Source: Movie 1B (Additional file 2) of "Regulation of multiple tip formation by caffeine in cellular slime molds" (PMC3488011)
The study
The authors place slugs, the motile multicellular stage of Dictyostelium, on agar containing caffeine, a drug that antagonises adenosine and interferes with cAMP signalling, and examine how slug organisation, cAMP signalling, cell movement and cell types respond.

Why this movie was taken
It follows individual cells inside a caffeine-treated slug; a companion movie shows an untreated control. Wild-type D. discoideum AX2 cells were stained with the green fluorescent dye CFSE and mixed 1:49 with unlabelled AX2 cells. The mixture formed slugs, which were moved to non-nutrient agar with 5 mM caffeine and imaged by fluorescence microscopy soon after transfer. Green marks the labelled cells only; it does not report cell type or signalling. Unlabelled cells are dark. Single panel, 6 frames (about 5 distinct), 640 by 480 pixels. No clock, scale bar or label is visible in the supplied frames; frame interval and scale are not stated for the movie, and which end of the slug is the front is not marked.

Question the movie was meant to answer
How do the labelled cells behave within the slug over time in the presence of caffeine?

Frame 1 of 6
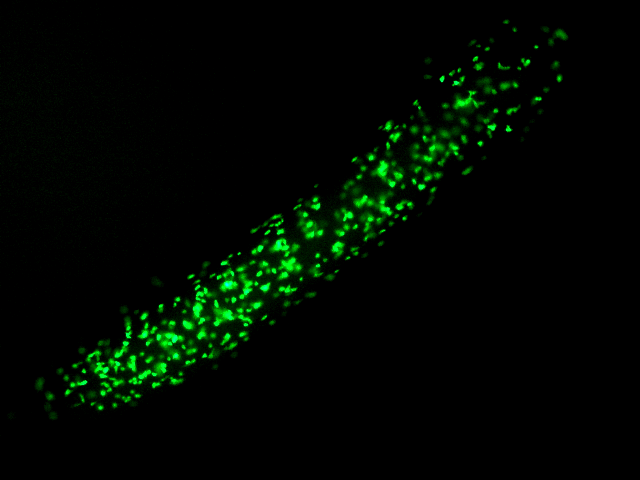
A Dictyostelium slug is a migrating body of amoebae, held together by cell adhesion and a slime sheath. In untreated slugs, the front fifth or so is mainly prestalk cells, with the organising tip at the extreme front, and mostly prespore cells follow. In the classical model, the tip emits cAMP pulses that cells relay rearward while moving up each wave, so the crowd advances as one. Such waves have been imaged in migrating slugs (PMC6478855), although other work finds that periodic cAMP waves fade once slugs form (PMC9300675). Adenosine, formed as cAMP is broken down, is thought to help the tip suppress rivals. Caffeine antagonises adenosine, and 5 mM stops cAMP waves in mounds almost at once (PMC6478855), so it could weaken both the guidance and the single tip's dominance. CFSE-labelled cells, mixed one in fifty, let individuals be followed through the crowd.

Soon after transfer, the slug is still one continuous, elongated body without separate secondary tips. Labelled cells occupy its whole length, as expected if they mixed freely with their neighbours, although they are sparser toward one end. That could reflect uneven mixing, sorting or focal depth. Many cells along the flanks are elongated roughly parallel to the slug's axis, consistent with polarised, axial movement, while others are rounder or clustered. A single frame cannot show whether cells are moving, or which end leads.

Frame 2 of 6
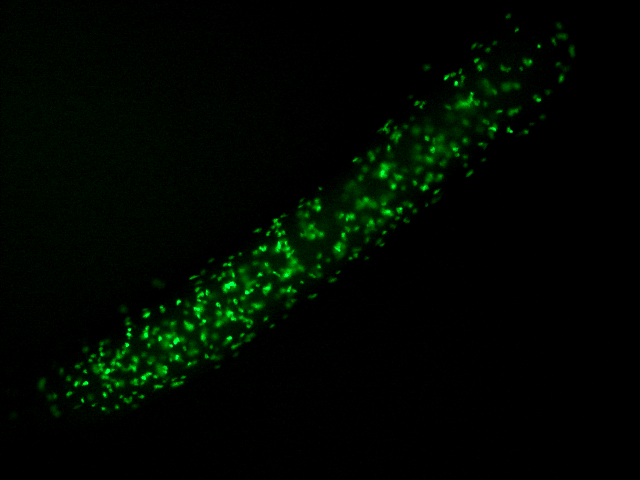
The slug's cells keep almost exactly the same neighbours over this interval. Labelled clusters are recognisable along the whole body, and a short file of cells running inward from one flank persists. The clearest rearrangements are local. Near mid-body, a streak of elongated cells along that flank becomes a more compact group, and at the rim of the sparser end a tight bright pair gives way to cells spaced along the edge. Both suggest that individual cells are still crawling, probably by actin-driven motility, though a focus change could contribute.

Most of what moves is shared: the whole body shifts sideways by a fraction of a cell width, and faint spots outside the slug move with it, so this is probably drift rather than gliding. Beyond that shift, cells at the sparser end lie only marginally further out than the middle, and those at the opposite end marginally inward. The general dimming probably reflects bleaching, focus or exposure rather than loss of cells.

Caffeine could limit coordinated travel by weakening cAMP relay, but the unknown frame interval prevents calling the cells slow. If the whole slug glided as a unit, neighbours would also stay together.

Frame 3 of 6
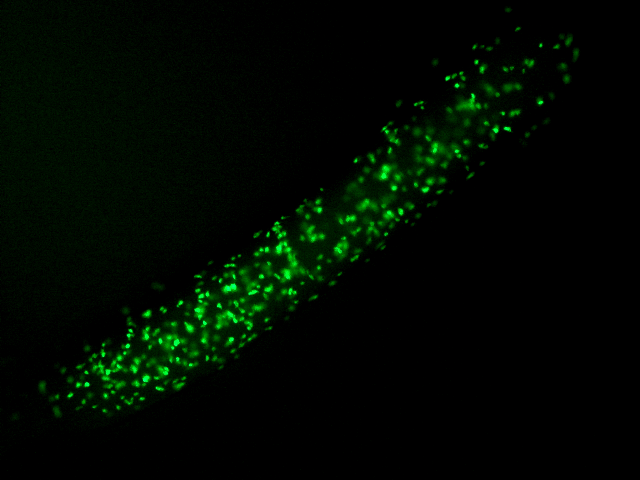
The slug's cells still mostly keep their neighbours, with no coordinated stream along the axis. The short file running inward from the flank persists, and most clusters on either side of it stay almost in place. Adhesion and crowding probably help preserve this arrangement, but the slight movement means that guidance, motility or a short interval could equally explain it.

Changes remain local: the mid-body cluster beyond the file looks looser, and a few nearby cells change shape or spacing. This fits continued crawling or protrusion on a small scale, although a slight focus change could also separate or reveal cells.

Labelled cells at the sparser end again lie slightly further out, while those at the opposite end sit marginally inward. The central cells share the body's slight sideways shift but do not advance along the axis. Uniform drift would carry all of them equally, so the repeat strengthens the case for slow lengthening at the sparser end, though a focus or tilt change is not excluded. No secondary tip is evident; from this slug alone, none of this can be assigned to caffeine.

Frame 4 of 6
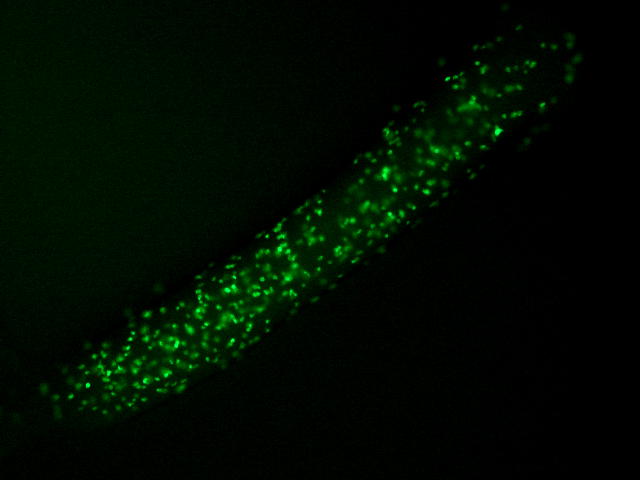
The slug's cells still show local motility without bulk streaming: nearly all labelled clusters keep their places and neighbours, including the file running inward from the flank. That file now resolves into more separate cells, and a tight pair deeper in the body has spaced apart slightly. Near the sparser end, two neighbouring flank cells give way to one larger bright patch, perhaps because they came together or overlapped in depth. Small protrusions and crawling within an adhesive crowd could produce such changes.

Cells along the opposite flank look rounder and blurrier, but softened focus there makes loss of polarity an unsafe reading.

Several cells at the sparser end again lie further out while the middle stays almost fixed along the axis. This third shift is the largest so far, though still less than a cell width, and fits slow extension of that end rather than uniform drift. It is uneven from cell to cell and confined to about the last tenth of the body. Weak cAMP guidance under caffeine could leave cells motile but poorly coordinated; that remains a hypothesis. The slug keeps its single outline, with no visible secondary tip.

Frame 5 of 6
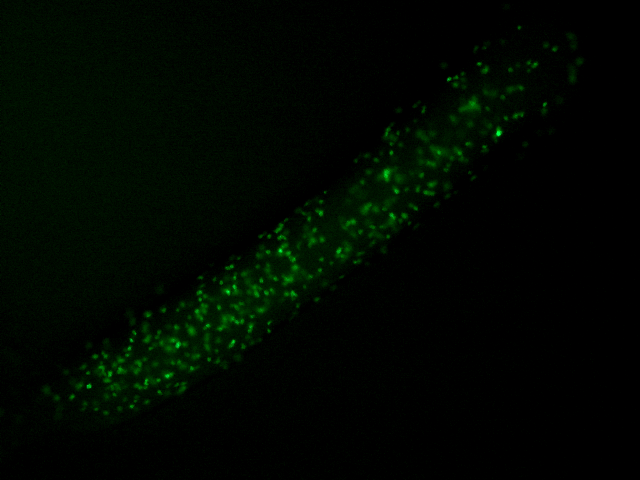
The slug's cells again keep their neighbours: the file running inward from the flank, the shorter row nearer the densely labelled end and most interior clusters all persist. Individual shapes still change slightly. In the denser half, a compact bright cell now looks drawn out, perhaps two cells separating, and a nearby pair merges into a streak across the axis. Small protrusions or crawling in a crowded, adhesive mass could do this, though focus shifts could mimic it.

The whole body, interior included, again shifts slightly sideways, probably by drift. On top of that, cells in about the last tenth of the sparser end move outward for a fourth time while the middle barely advances along the axis. Uniform drift or gliding of the whole slug cannot produce that difference, so slow lengthening of this end gains support, although a change in its height or tilt could contribute. The two flanks also move very slightly apart, by about one per cent of the slug's width, as if the body were settling or flattening a little. Nothing shows labelled cells travelling through the slug. Weakened cAMP guidance remains compatible with this, but so does a short interval. The overall dimming, probably bleaching or defocus, does not indicate cell loss.

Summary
A Dictyostelium slug is a crowd of amoebae held together by adhesion and a slime sheath. In the classical model, cAMP pulses from the tip are relayed rearward and guide cells forward, while adenosine helps keep one tip dominant; how far cAMP waves persist in slugs is disputed (PMC6478855, PMC9300675). Caffeine could weaken both. CFSE marks a random sample of cells, irrespective of fate.

Without a clock, frame order is the only timescale. In frame 1, labelled cells occupied the whole slug but were sparser toward one end, and many flank cells lay along the axis. Through frames 2–6 nearly all cells kept their neighbours, including a file running inward from one mid-body flank. Only shapes and spacings changed locally, probably through small protrusions or crawling. The whole body shifted sideways with faint spots outside it, probably drift. Beyond that, cells in the last tenth of the sparser end moved outward in every interval, by about one cell width (under one per cent of the slug's length) by frame 5, while the middle did not advance. The slug also broadened by about five per cent over frames 1–5. Both trends continued in frame 6. The slug stayed single, without visible secondary tips.

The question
Partly answered. Soon after transfer to caffeine, labelled cells stayed in place relative to one another: the same clusters and mid-body file persist, with minor reshaping but no coordinated stream, obvious rotation or sorting along the slug. The sparser end lengthened slightly relative to the middle, which drift alone cannot explain, although a change in its height or focus could contribute.

In the untreated companion movie, one end clearly draws in toward the other and labelled cells rearrange between frames so much that most local patterns cannot be matched. The contrast fits weakened movement or coordination under caffeine. It does not demonstrate it: neither movie states its frame interval, so speeds cannot be compared, each shows one slug, and neighbours would also stay together in a gliding slug. Cell types and cAMP signalling are not reported.

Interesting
1. The sparser end extended by about a cell width while the middle stayed put, and cells at its rim changed spacing. This may be the leading tip, still pushing forward without pulling the body along. The relative displacement is fairly clear; its meaning is not, because polarity is unmarked and tilt is uncontrolled. Three-dimensional tracking against fixed beads in the agar, with a prestalk reporter, would test it.

2. A poorly labelled oblique band persisted at mid-body beside the inward-running file. It could be a fold, a local difference in cell mixing or a boundary between cell groups. The band is fairly clear; its meaning is not. Optical sections with all nuclei labelled, plus prestalk and prespore reporters, would distinguish these.

3. The flanks moved slightly apart without matching stretch along the mid-body. The slug may be flattening onto the agar, perhaps as its cells lose axial pull or tension. Low confidence, because the change is small and only one plane is seen. Side views of slug height with and without caffeine, and after washout, would test it.

